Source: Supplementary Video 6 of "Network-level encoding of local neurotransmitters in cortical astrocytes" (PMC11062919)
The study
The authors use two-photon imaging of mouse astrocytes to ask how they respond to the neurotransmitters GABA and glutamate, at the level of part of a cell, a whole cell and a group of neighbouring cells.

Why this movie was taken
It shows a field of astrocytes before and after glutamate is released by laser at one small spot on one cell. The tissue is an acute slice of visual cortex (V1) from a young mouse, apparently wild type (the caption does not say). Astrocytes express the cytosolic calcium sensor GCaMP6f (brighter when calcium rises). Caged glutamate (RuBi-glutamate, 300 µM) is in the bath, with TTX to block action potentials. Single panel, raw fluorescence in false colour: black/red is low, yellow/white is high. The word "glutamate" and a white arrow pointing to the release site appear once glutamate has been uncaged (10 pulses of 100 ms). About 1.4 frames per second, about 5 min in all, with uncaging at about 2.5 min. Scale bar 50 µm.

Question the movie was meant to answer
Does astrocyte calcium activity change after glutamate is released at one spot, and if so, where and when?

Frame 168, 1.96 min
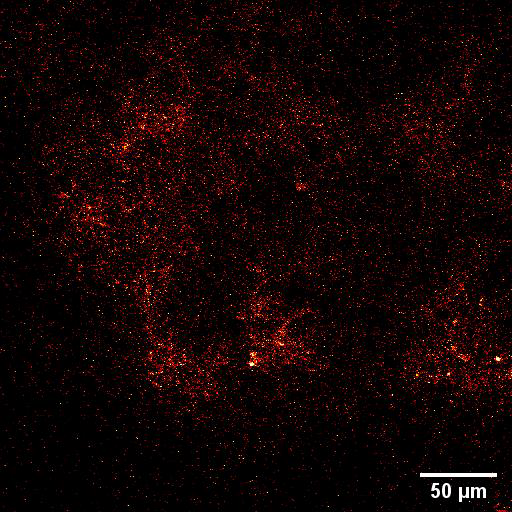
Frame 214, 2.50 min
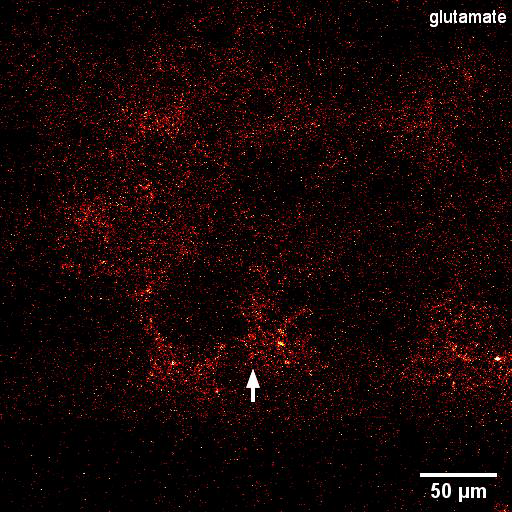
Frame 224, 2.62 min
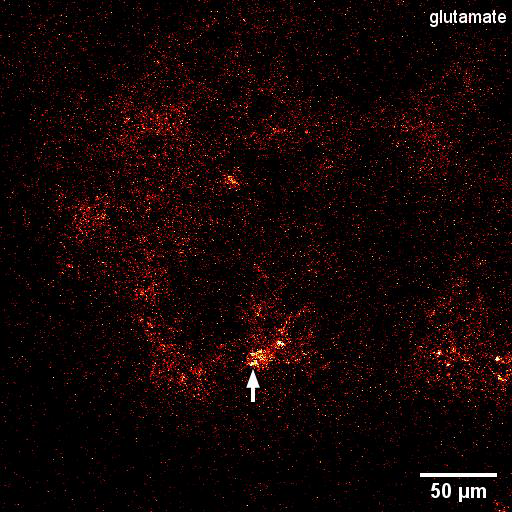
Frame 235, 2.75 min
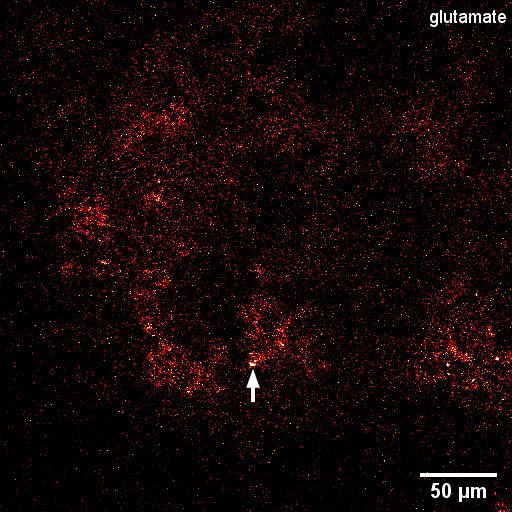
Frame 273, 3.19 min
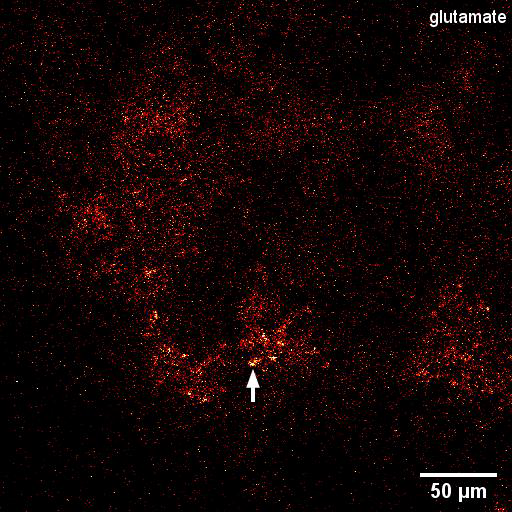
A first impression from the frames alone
The evoked calcium signal spreads in one direction along a process route, not as a disc around the release point. Between about 2.53 and 2.66 min the patch extends from the cell's lower margin toward the branch base about 20 µm away, while the upper territory, not much farther off, shows almost no rise. Free diffusion of glutamate should recruit nearby processes more symmetrically within the cell. The direction suggests that process geometry, receptor placement or store continuity decides which part of the cell answers. The release point lies at the cell edge, which alone restricts possible directions.

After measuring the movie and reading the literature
Glutamate-evoked calcium spreads lopsidedly inside one astrocyte
In one recording of one astrocyte, calcium rose where glutamate was released and then crept 16-18 µm toward the cell's branch base over about five seconds, while an equally near and equally bright part of the cell did not respond.

What is missing comes first. This is one stimulus in one cell. Glutamate was not imaged here, no receptor or store was blocked, and only one point was tried. The movie can show where and when calcium rises, not why.

When glutamate is released at the lower edge of this astrocyte, calcium rises there within about 2 s. Over the next five seconds the rise extends 16-18 µm toward the branch base, then withdraws. The first reader's description holds with two corrections. Within 4 µm the rise is nearly all-round and the skew appears farther out. The branch base itself, about 22 µm away, is barely recruited (z 2.6).

At 12-20 µm dF/F is 0.73 toward the branch base and 0.00 straight up, where resting fluorescence is the same. The upper part does fire spontaneously before the stimulus, so it can respond. Half-rise comes later with distance, near 4 µm/s, though not in perfect order. Drift, saturation, repeated frames and the laser flash do not explain this.

Some measurements weaken it. The far axis zone fired alone at frames 1-30, and 9% of pre-stimulus windows match the evoked level there. A left sector at 16-20 µm also rose (z 3.0). A coincident spontaneous event therefore keeps about 17%.

Other movies give mixed support. With GABA at nearly the same spot, movie 5 shows a similar flash and no local response. Movies 4 and 3, which look like one further cell, show spread along visible processes by eye, but one-way spread in neither. In movie 4 the strongest arm ran upward rather than to the soma, and in movie 3 the spread was broad.

The authors' iGluSnFR recordings put glutamate at about 25 µm², a median reach of 5-6 µm and 0.5-1 s. The calcium patch is larger and slower, so an advance inside the cell is likelier. That remains an inference.

The paper reports responses beyond the transmitter's reach, divided by distance only. Its propagation and direction analysis covers neighbouring cells. The nearest known result is node-to-node spread gated by shaft width. Spread along processes to the soma over seconds, and arbor-to-soma onset in cortical cells, are also known. What is left is one evoked example of known behaviour. A fixed preferred route is not shown and would need several release points around one cell.

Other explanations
1. Local response plus a coincident spontaneous event on the axis, about 17%. For: that zone fired alone at frames 1-30; 9% of pre-stimulus windows match. Against: contiguous growth with later half-rise farther out. No shuffle test of the whole sequence was run.
2. Patchy receptors or excitability with glutamate reaching farther than usual, about 10%. For: the published maximum-distance plot has a tail to about 20 µm. Against: delay of several seconds, against 0.5-1 s glutamate events. Not testable here.
3. Edge geometry or uneven sensor alone, about 5%. Explains the empty lower side and weak left; fails for the upper sector with equal resting fluorescence.
4. Laser, drift, saturation or display artefact, about 3%. Flash ends at frame 215, growth follows; the GABA movie has a similar flash and dF/F -0.10 or -0.04 within 5 µm. This is 1 recording, and GABA order relative to glutamate is not stated for it.
Not exclusive of these: other arms leaving the focal plane could make the spread look one-way.

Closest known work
Nearest: PMC7170846 (passages opened). Events start at a node, spread through shafts to neighbouring nodes; the amplitude passed on depends on shaft width. Same: process geometry gates intracellular spread. Differs: spontaneous, micrometre scale, organotypic slices. Its authors also note that sequential external activation could look the same.
PMC11089000 (passages opened): on average, propagation from distal processes to soma along visible processes over several seconds, hippocampus in vivo. Differs: no point stimulus.
PMC11649242 (passages opened): cortical astrocytes, arbor-to-soma onset, soma recruited only when >23% of the arbor is active. Fits a local signal that fades near the branch base. Differs: sensory or ATP stimulus.
PMC10278990 (opening of abstract only): distal processes first, then soma, in locomotion.
PMC6726244 (opening of abstract only): model of geometry in fine processes.
PMC11062919: source paper (passages and figures opened).
Left as new: only that one point input of glutamate, in one cell, gave a lopsided, seconds-long spread with an unresponsive but competent territory nearby.

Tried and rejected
Sensor density as the cause: rejected for the upper sector by equal resting fluorescence. Saturation, drift, repeated frames, light artefact: absent or too short. Z scores against pre-stimulus blocks on the far axis: weak (1.6 at 12-16 µm, 5.4 at 16-20 µm), inflated spread from frames 1-30; window ranks still leave 9%. Shape fit of the patch (30 x 15 µm): discarded, merges with the drawn arrow. GABA movie repeated after registering the 9.7, 3.6 px offset, same null. Earlier site event as an example of the route: rejected, stays local. Re-use of the route late in the movie: not supported as specific. Linear versus diffusive advance: not separable. Release points in movies 3 and 4 were placed by eye from the arrows, so their sector values are approximate.

